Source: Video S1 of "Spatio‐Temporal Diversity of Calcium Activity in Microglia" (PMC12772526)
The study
The authors use two-photon imaging of microglia, the brain's resident immune cells, in the cortex of living, awake mice. They extract calcium events with event-based software (AQuA) instead of hand-drawn regions, to measure calcium activity in time and space within single cells.

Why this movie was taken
It is the raw-data example for the basic description of microglial calcium activity. The mouse is an Iba1-GCaMP6 transgenic (Iba1-tTA x tetO-GCaMP6), in which microglia express the calcium indicator GCaMP6 (brighter when calcium rises). No drug is mentioned for this movie. Imaging is through a cranial window over the left primary motor cortex; the 10 min length fits the recordings made 30-60 min after window surgery, but the caption does not say so. Single panel, raw fluorescence in pseudocolour (apparently dark blue low, yellow-white high; no key shown). Five Z-planes 3 µm apart were acquired, one volume every 2 s; the movie is probably a projection of these. Clock is min:s, 00:00 to 10:00. No scale bar; stated 0.25 µm per pixel, so about 128 µm across if uncropped.

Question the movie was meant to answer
Does calcium change in microglia of the awake brain, and if so where in the cell, when and for how long?

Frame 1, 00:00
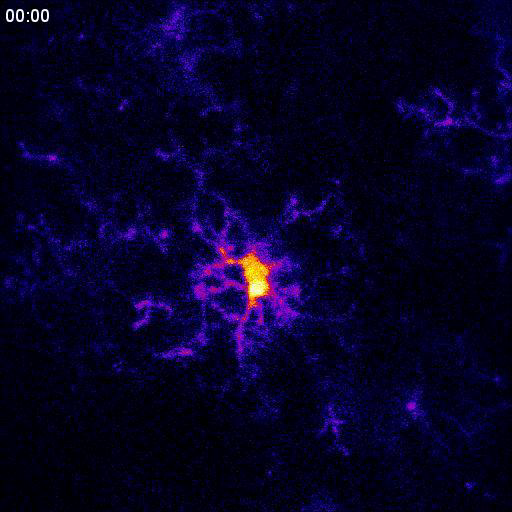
A microglial cell sits here in the motor cortex of an awake mouse, its soma giving off branched processes that split into finer twigs. This ramified form is typical of surveying microglia, which in other work continually extend and retract their processes to sample synapses, vessels and extracellular signals such as ATP. Receptors for such signals can raise cytosolic calcium, by release from the endoplasmic reticulum through IP3 receptors or by entry across the plasma membrane. GCaMP6 reports those rises, and the recording asks whether they occur without an applied stimulus, in which compartment, and for how long.

At the start, the soma, roughly 6 by 12 µm if the field is uncropped, is by far the strongest GCaMP6 source, with signal falling along the primary processes into the arbor. That gradient does not yet show high somatic calcium, because a thick soma holds more indicator than a thin process; only change over time can separate the two. The brighter lower half of the soma may mark cytoplasm beside a dimmer nucleus, or locally raised calcium. Dimmer, disconnected branches around it probably belong to neighbouring microglia whose somata lie outside the imaged depth, though some nearby pieces could be this cell's own distal processes.

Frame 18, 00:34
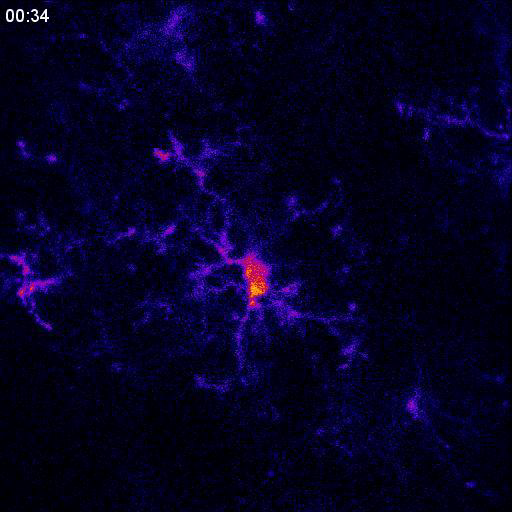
Calcium is changing independently in different parts of the microglial network, with no applied stimulus mentioned. The soma's GCaMP6 signal falls over the 34 s, apart from a slight pause around 00:12-00:16, while its shape holds. It was therefore probably already in a calcium elevation when recording began, now being cleared by pumps into the endoplasmic reticulum and out of the cell; bleaching or a focus shift could add to the fall.

Neither loss easily explains the long upper process, which brightens at its tip by 00:06, along much of its length by 00:12-00:16, then partly fades. Its now-traceable path to the soma supports the earlier suggestion that some outlying pieces belong to this cell.

Between 00:28 and 00:34, a branched segment at the left edge, probably a neighbour's, lights up across nearly 20 µm. That is far too fast for process growth, so calcium most likely rose in existing branches, perhaps after local ATP or another transmitter; the trigger is not visible.

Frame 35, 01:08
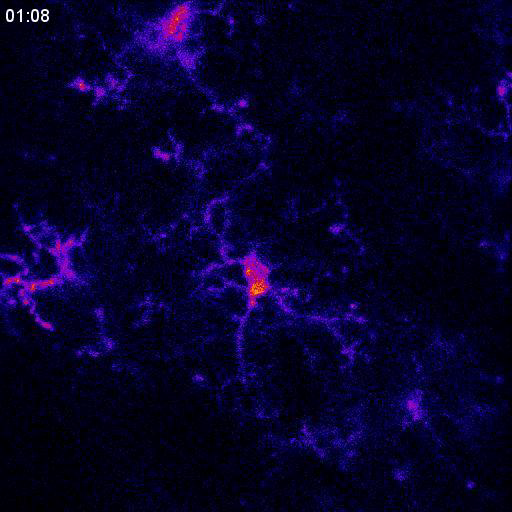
Calcium rises in one process of the central microglial cell without a matching surge in its soma, so the branch is acting largely as its own signalling compartment. The long upper process, which had already flickered around 00:12-00:16, brightens along its length by 00:40, stays high for about 16 s, and collapses between 00:56 and 01:02, its tip fading last. Its strongest shaft signal shifts toward the soma, reaching the process base by 00:56. Release may be spreading locally between ER sites, with the narrow junction and the soma's larger volume, pumps and buffers limiting its entry; this is a guess. A lower-right process also brightens around 00:52-01:02, later than the upper one.

Neighbours keep their own timing. Between 01:02 and 01:08, the left neighbour's arbor brightens again and recruits an adjacent branch, while a probable soma at the top rises after its nearby branches became visible. Focus drift may reveal some faint twigs, but the central soma's steadiness argues against drift explaining these large changes.

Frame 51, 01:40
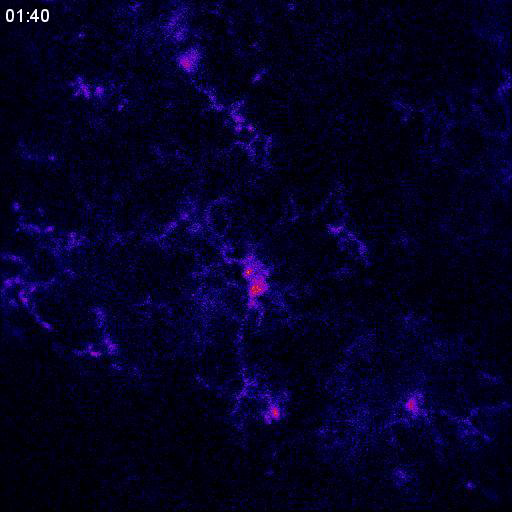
Calcium is now being cleared from much of the left neighbour's arbor while new, smaller events start elsewhere. Within that arbor, the strongest GCaMP6 signal passes from the lower branch at 01:08 to the upper fork and its outer twig by 01:14-01:18. Signal then fades, leaving only patches by 01:40. Tens of seconds is long for GCaMP6's own off-rate, so continued release or entry probably prolonged the rise before pumps prevailed.

In the top cell, signal moves outward: the probable soma dims after 01:12, a compact site beside it, probably a process base, brightens by 01:24-01:30 and stays raised, and a chain of twigs about 18 µm farther out peaks only by 01:36-01:38. This could be spread from the soma or separate local release in turn.

A lower-right neighbour's branch fires abruptly at 01:24 and is mostly dark within about 4 s, with weaker, patchy returns at 01:32-01:38 and little somatic change, as a brief local release would give. By 01:30 a spot appears near the central cell's lower process and persists, though its ownership is uncertain. The central soma dims between 01:10 and 01:28; a small focus shift may contribute, but cannot easily explain these staggered, opposite changes.

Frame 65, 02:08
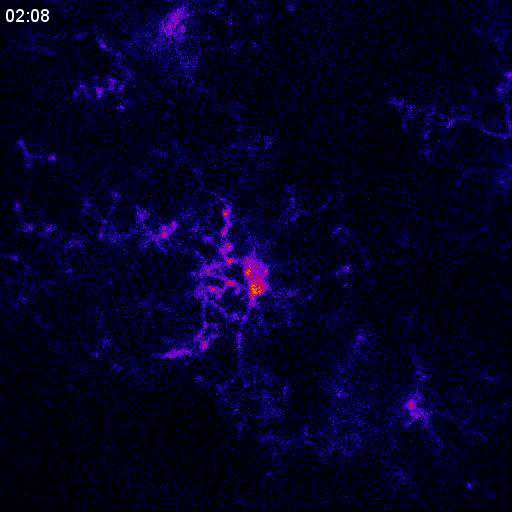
The central microglial cell now mounts a calcium rise that spans several branches and includes its soma, so its compartments are not always isolated. Fine branches beside the soma brighten faintly at 01:50 and clearly by 01:54; by 01:58 the soma, an upper branch and a lower-left tuft have joined. Signal then reaches farther out, with the upper twig peaking around 02:04 and the outermost lower-left twig lighting last, by 02:08. That tuft-to-twig advance, under 1 µm/s, suits a slow relay, perhaps IP3-driven release from successive ER sites, though an extracellular signal such as ATP reaching the branches in turn would look similar. Because nearby branches lead the soma, they may have recruited it.

Elsewhere, calcium clears from the top cell's compact site as a distal patch of the adjoining chain brightens around 01:50. A lower-right neighbour's branch stays raised from 01:44 to 01:58, then fades, while its soma changes little. The spot near the central cell's lower process has also gone, making it a transient event.

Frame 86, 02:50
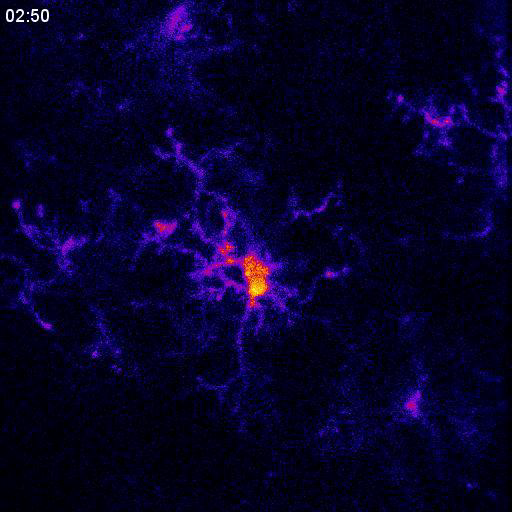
The central microglial cell now carries calcium into its soma much more strongly than in the 01:50-02:08 event. Its upper process leads: the outer shaft brightens by 02:28 and stays high at 02:36, while the soma barely changes. By 02:42 the shaft has dimmed as its base strengthens, and the soma climbs from 02:44 and is still rising at 02:50. The outer shaft and tip light again at 02:46-02:50, so this is more than one pulse handed inward; process and soma may by then share one rise. The earlier event at 00:40-00:56 also moved inward but stopped at the base, so coupling to the soma probably varies, perhaps with how ready ER stores and IP3 receptors are to release. Independent somatic release is also possible. By 02:50 the processes below the soma have joined, while the lower-left tuft has faded; a focus shift could add to their visibility.

The lower-right neighbour's soma and processes rise together by 02:28, peak near 02:32-02:36 and largely clear by 02:44, its first clear somatic event. The upper-right neighbour's signal moves from its edge branches to an inner branch point, and the left arbor reactivates from 02:36, so the cells show no common rhythm.

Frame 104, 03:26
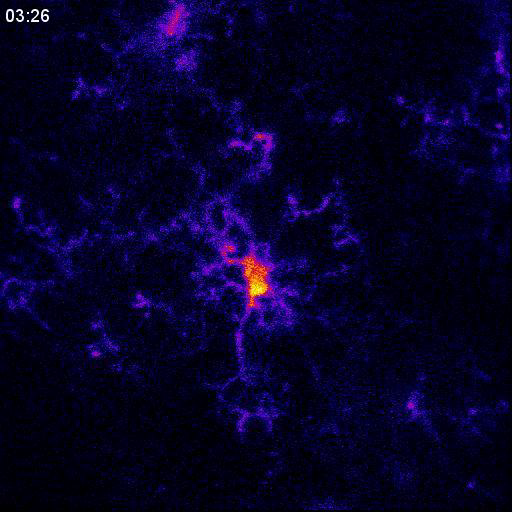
The central microglial cell holds its somatic calcium rise for about half a minute while activity shifts to its distal arbor. The soma and upper process base strengthen by 02:56, stay high until about 03:20, and weaken by 03:26. That plateau outlasts GCaMP6's off-rate, so release or entry probably continued, perhaps with store-operated influx, before pumps gained ground.

The lower process shaft strengthens first, then its terminal tuft, over 25 µm from the soma, becomes clear by 03:14 and remains at 03:26. This order suggests outward spread, opposite to the upper process's inward sequence, although local activation of the tips is possible. A separate upper branch, probably this cell's, appears by 03:02 and develops a hot spot near its bend by 03:20 as the original upper shaft fades, so the branches do not simply follow the soma. Brief dimming of several branches at 03:08 may be a focus shift.

The lower-right neighbour's outer processes flare around 02:52-02:56. The top cell brightens slightly then too, dims, and climbs again from 03:08-03:10 to a peak near 03:20, so each keeps its own timing.

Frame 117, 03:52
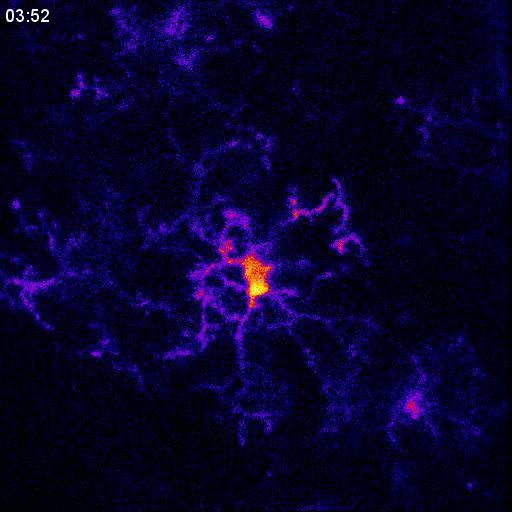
The central microglial cell clears only part of its somatic calcium before a second rise begins, so its soma can be re-engaged within seconds. GCaMP6 in the soma falls to a low around 03:34-03:40, then recovers by 03:44 and stays high. The left arbor leads: its outer lower-left twig appears faintly at 03:34, and by 03:40 signal runs along the looping branches to the process base while the soma is still low. This order suggests inward recruitment, the reverse of the outward advance at 01:58-02:08, so direction probably depends on where release starts; shared extracellular input remains possible.

A hooked branch to the upper right, perhaps this cell's, develops a distal hot spot by 03:40 and an inner one by 03:52, while the upper bend's hot spot fades. These opposite changes argue against focus drift alone.

The lower-right neighbour's outer process flares at 03:44, then fades as its soma brightens by 03:52. The left neighbour reactivates as the top cell dims.

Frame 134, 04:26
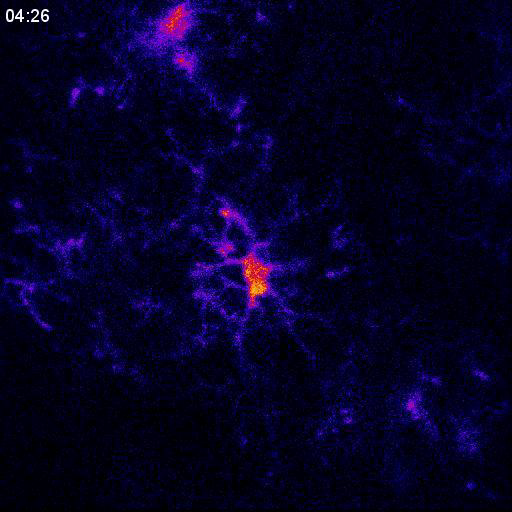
The central microglial cell now clears much of its somatic calcium while its left arbor stays active. GCaMP6 in the soma remains high until about 04:04, steps down by 04:08 and then changes little apart from a small bump near 04:22, so removal is probably balanced by residual release or entry. The left process dips with the soma at 04:08-04:10 and recovers by 04:14. The branch node above it and a hot spot roughly 8 µm beyond climb together between 04:12 and 04:20, the node ahead by only about 2 s. So small a lag fits fast outward relay or a trigger shared by both sites. Fading of the hooked upper-right branch over the same period argues against a uniform focus shift.

The top cell's compact site starts to rise at 04:12-04:14, and its soma surges only between 04:16 and 04:20. This reverses the order around 01:04-01:30, so calcium there may travel either way, or each part may release on its own.

The lower-right neighbour's soma peaks with a right-hand process near 03:58, another process is prominent by 04:04, and then the soma fades. The left neighbour's lower branch, bright until 04:24, also dims by 04:26.

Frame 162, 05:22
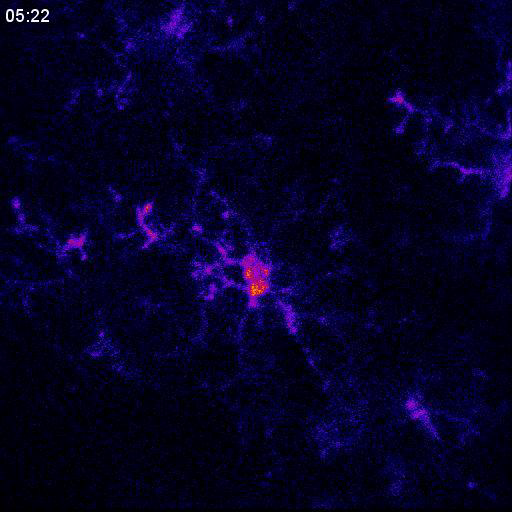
The central microglial cell now keeps its soma at a lower calcium level while its branches take turns. GCaMP6 in the soma drops by 04:36 and then changes little, yet the upper hot spot stays high until about 04:44 as the twig beyond it brightens, strongest around 04:44-04:54 and over 20 µm out. This order suggests outward relay. Activity then returns nearer the soma at 04:54, reappears at the hot spot at 05:00-05:04, engages the left tuft by 05:12 and a lower-right process by 05:22.

Between this cell and the left neighbour, a branch of uncertain ownership brightens at one end by 04:54 and along its length by 05:12, while the neighbour's branch node peaks at 05:12. The upper-right neighbour's distal branch brightens first, by 04:58; a probable soma at the edge follows about 10 s later, and the process beside it by 05:18-05:22. Signal may have run inward and then out again, or each part may have released separately.

The top soma rises again around 04:44-05:04 without its compact site, so the two are only loosely coupled.

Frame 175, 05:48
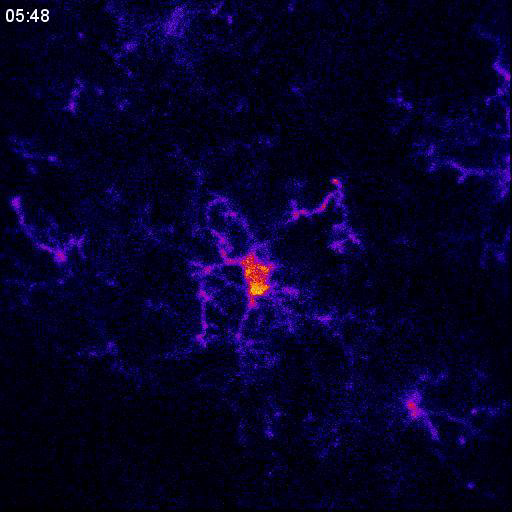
The central microglial cell ends its low-calcium phase with a new somatic rise, again preceded by branch activity. The upper-left process strengthens first, with hot spots along it by 05:36, while the soma climbs modestly from 05:30 and peaks only around 05:44, as that process dims. The branch may therefore have helped recruit the soma, though independent release in both remains possible. The left arbor fires from its far end: the outer lower-left twig lights over about 8 µm by 05:40-05:42, its tuft by 05:44-05:46 and the branch node by 05:48. That is inward, as at 03:32-03:42 and opposite to 01:54-02:08, so where release starts probably sets the direction.

The hooked upper-right branch activates from its inner end at 05:30 to its tip and side twig by 05:48, the tip about 8 s and 14 µm behind, near 2 µm/s. At 03:40-03:52 its distal end led, so the same branch can probably relay calcium either way, depending on where release starts.

The lower-right neighbour's soma and processes peak around 05:36-05:40, then partly clear while the central soma is still rising. The branch of uncertain ownership fades by 05:48.

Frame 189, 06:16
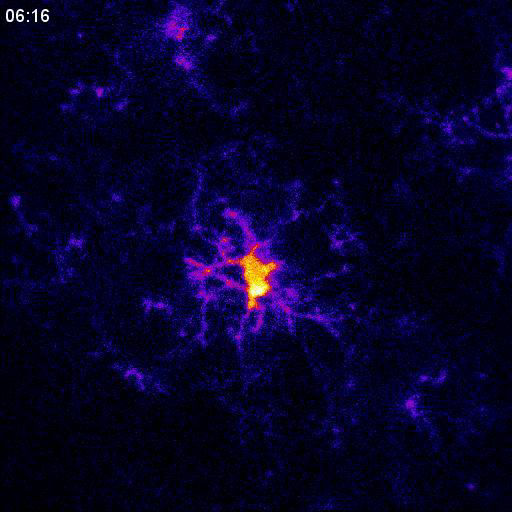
The central microglial cell drives its soma to a stronger calcium rise, and this time the proximal arbor follows it. GCaMP6 in the soma steps up between 05:52 and 05:58 and stays high through 06:16, so the 05:44 peak I described was only a first step. Renewed release, probably sustained by store-operated entry, is outpacing the pumps.

The lower process brightens toward its distal tuft by 06:02, then fades. The lower-right process builds near the soma by 06:02, but its outer part, about 20 µm out, was already active at 05:42-05:46 and lights again at 06:02-06:04 before the whole length is continuous by 06:12-06:16. Its parts therefore show no clear direction of spread. The upper process base strengthens gradually to 06:12. The hooked branch meanwhile clears, which argues against a simple focus shift and shows that high somatic calcium does not sustain every branch.

The top cell's soma rises by 05:54-05:58, its compact site about 4 s later and further by 06:14-06:16. The soma leads here, whereas the site led at 04:12-04:20, so the order varies. The lower-right neighbour's soma clears by 06:02, then recovers slightly.

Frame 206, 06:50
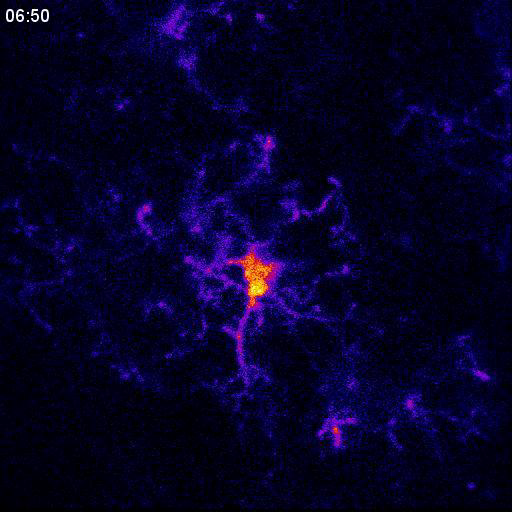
The central microglial cell now ends its longest somatic calcium plateau so far, close to 50 s, while its distal branches become active. GCaMP6 in the soma stays high from 05:58, crests near 06:30 and falls clearly from 06:46, so pumps are probably overtaking release or entry. The left arbor peaks at 06:28-06:32, yet its outer lower-left twig flickers both before, at 06:20-06:26, and after, at 06:36-06:38, so it does not simply follow the arbor. The lower process instead strengthens as the soma clears, its shaft and first terminal branches, about 20 µm out, brightest at 06:50. The farther tuft that lit at 03:14-03:26 stays dark, so this signal stops short of it.

The hooked branch flickers at its inner node at 06:22-06:28, clears by 06:38, and then fires along its length within a few seconds, at 06:42-06:50. By 06:50 an upper distal twig and a curved piece to the left, of uncertain ownership, also rise.

Near the lower-right neighbour, a compact branched site builds from 06:22 to 06:38 and persists, while a process farther right flares at 06:30-06:32, holds for about 18 s and fades by 06:50. That neighbour's soma changes little, so these are probably local events.

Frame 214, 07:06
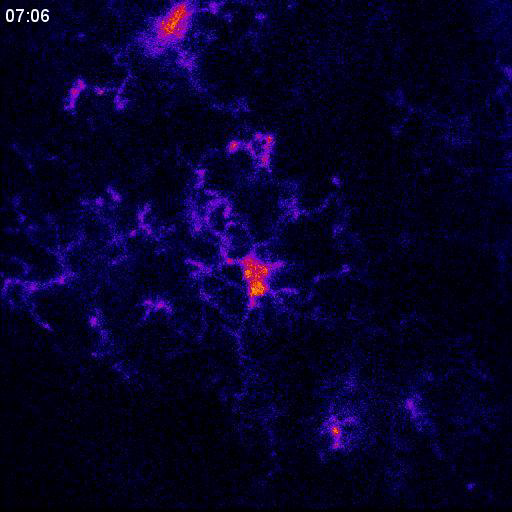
The top microglial cell now produces an abrupt somatic calcium rise, about as strong as its 04:44-05:04 event, and other parts of the cell activate before it. A chain of twigs about 25-30 µm from that soma brightens by 06:54-07:00, and the compact site beside the soma by 07:00-07:02. The soma then surges between 07:00 and 07:04, and by 07:06 a faint path links it to the chain, which therefore probably belongs to this cell. Inward recruitment is possible, but so abrupt a somatic rise could also be independent release.

The central cell keeps clearing calcium from its soma, and the lower process that strengthened late has largely dimmed by 06:56. Its upper distal twig instead stays active and gains a second hot spot about 8 µm away by 07:00-07:06, so distal release can continue as the soma recovers.

The left neighbour's stem and lower branch reactivate by 06:56-06:58 and stay high to 07:06, while its fork changes little. The upper-right branches fade meanwhile; a slight focus tilt could contribute to that contrast, but hardly to the top soma's surge.

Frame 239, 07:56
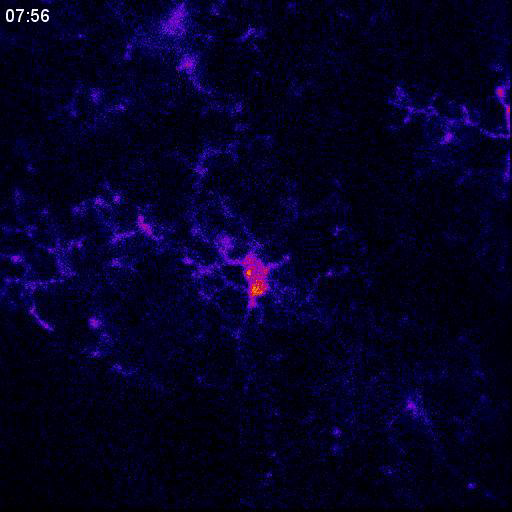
The central microglial cell interrupts its somatic clearance with another calcium rise, led by its upper-left process. GCaMP6 along that beaded process climbs from 07:06, and the soma steps up about 4 s behind it, by 07:14, which fits inward recruitment. Left branches strengthen by 07:20. Clearance then runs outward: the soma falls by 07:32 and the process base by 07:40, while spots about 18 and 28 µm out persist to about 07:40 and fade through 07:56. The outer spot rises again at 07:34-07:38 with the soma already low, which points to renewed local release more than slow removal.

The top soma's surge collapses by 07:14, much faster than the central cell's plateaus, and its compact site falls back with it. In the next rise, soma and site brighten together by 07:42-07:44, and the site and the process beyond outlast the soma at 07:56.

The upper-right neighbour's edge branches are active from 07:12 and strengthen by 07:48, before its distal tips fill in by 07:54-07:56, the reverse of the order around 04:54-05:08. The compact branched site near the lower-right neighbour largely clears by 07:14. Three of that neighbour's processes flash in turn, at 07:22-07:26, 07:40 and 07:46, with little somatic change, so these are probably local events.

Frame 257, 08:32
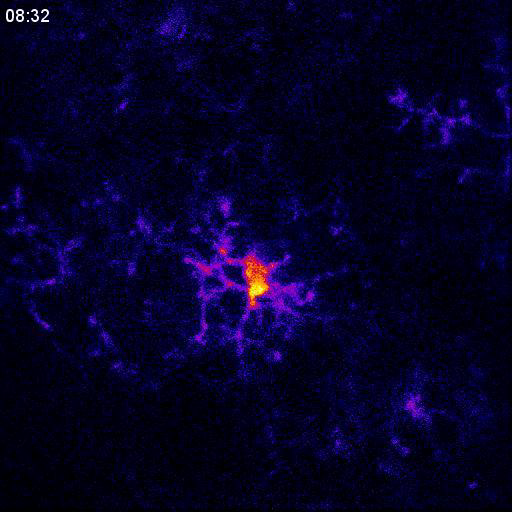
The central microglial cell finishes clearing calcium from its soma, then mounts its most extensive rise so far, engaging the soma and most of the nearby arbor. GCaMP6 in the soma falls to a low at 08:12-08:14, jumps by 08:20 and is still high at 08:32. Lower-right branches are faintly active by 08:08 and the hooked branch flickers near 08:16, so branches may have helped recruit the soma. The left loop and lower process then strengthen together through 08:26, followed by the upper node and right-hand tuft by 08:32. Such rapid, wide recruitment suggests release sites were primed across the cell, perhaps by shared receptor input.

The left arbor fires outward this time: its node rises by 08:21, its tuft by 08:29 and its outer lower-left twig only by 08:32, as at 01:54-02:08 and opposite to 05:40-05:48. Focus may help reveal branches, but hardly explains the somatic surge.

Among the neighbours, the top cell and the upper-right edge processes clear, while the upper-right distal branches strengthen by 08:32. The lower-right neighbour's curved process flares at 08:14 and largely fades as its soma rises modestly by 08:32. This argues against one field-wide trigger acting equally on all cells.

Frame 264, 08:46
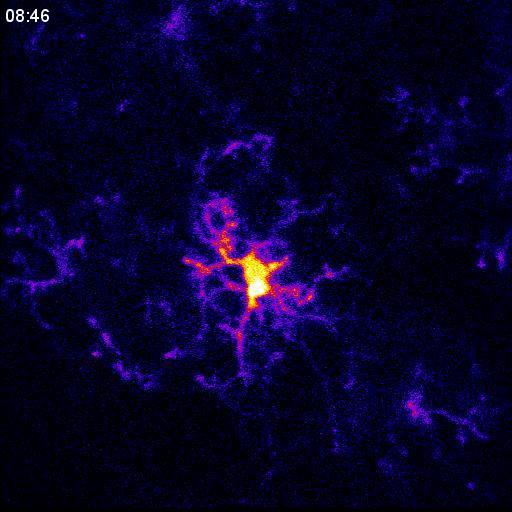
The central microglial cell pushes its whole-cell calcium rise higher and farther out, so 08:32 was still part of the climb. GCaMP6 in the soma increases steadily to about 08:42, then stays high, suggesting that release, perhaps with store-operated entry, still outpaces or matches the pumps. The right-hand tuft and lower process are clearly stronger by 08:40. The upper process follows from its base outward: base by 08:39, node by 08:43 and a terminal loop about 12 µm beyond the node by 08:46, roughly 3 µm/s and again consistent with outward relay.

An arc over 30 µm above the soma is faint by 08:36, before that loop peaks. It therefore probably follows another route or releases locally, and its ownership is uncertain. The outer lower-left twig brightens by 08:38 and stays lit, so this event reaches even that late-firing tip.

The lower-right neighbour's soma peaks near 08:36, before its right-hand process becomes clear at 08:44-08:46, favouring soma-to-process spread this time. The upper-right distal branches fade, again showing no shared timing.

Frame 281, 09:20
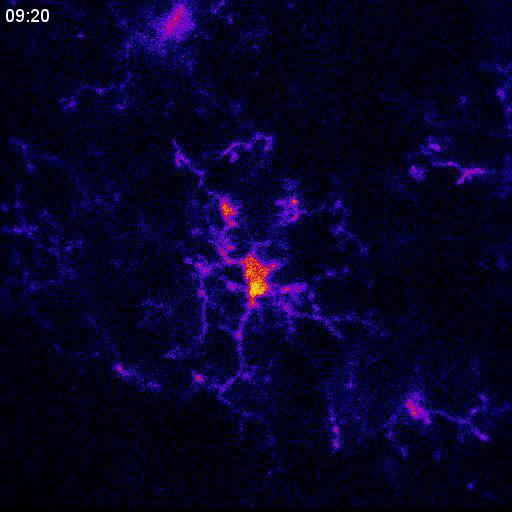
The central microglial cell ends its whole-cell event in stages, with its soma clearing while calcium signals continue in distal branches. GCaMP6 in the soma holds to about 08:58, then declines through 09:20, with a brief recovery near 09:14 and no clear low, as expected if pumps slowly overtake waning release or entry. The upper terminal loop instead concentrates signal into one hot spot that is highest from 09:04 to 09:16 and collapses by 09:20. A twig beyond it appears faintly at 09:04 and reaches its fork, about 20 µm from the spot, by 09:12-09:14, again suggesting outward relay. This twig bridges the gap toward the upper arc, so the arc probably belongs to this cell. The outer lower-left twig clears by 08:56 and lights a second time at 09:02-09:10 while the soma falls, so its tip can be re-engaged alone.

The top soma climbs gradually from about 08:54 to 09:20 while its distal twigs only flicker around 09:02, so no clear order is shown. In the upper-right neighbour, a lower branch brightens from its free end by 08:54 to its inner part by 09:08-09:12, suggesting inward spread, whereas the left arbor fades; the lower-right soma dips, then recovers by 09:20, so neighbours still follow separate timing.

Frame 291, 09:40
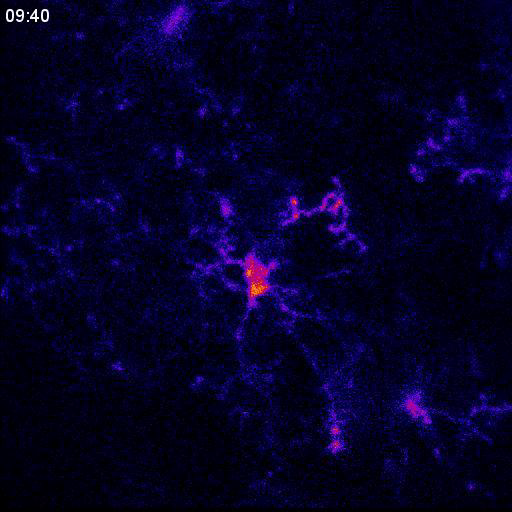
The central microglial cell is still clearing calcium from its soma and nearest branches, while the hooked upper-right branch runs its own event. GCaMP6 in the soma falls unevenly, with little change from 09:30 to 09:36 and then a clearer drop by 09:40, as pumps gradually outpace residual release or entry. The upper hot spot and arc dim much sooner. In the hooked branch, the inner tuft is already active at 09:20, the link to the loop strengthens by 09:24, and the loop and outer twig are strongest by 09:36-09:40. Outward relay is again likely, although the outer twig was faintly visible from the start.

A beaded branch left of the lower-right neighbour peaks at its far end around 09:24-09:30, then holds two spots. By 09:40 a faint thread points from it toward the central cell, leaving its ownership open. The lower-right soma dips as its lower process flares near 09:26-09:30, then recovers. The top soma clears, whereas the upper-right neighbour's branches become more extensive by 09:36-09:40, so clearance is not field-wide.

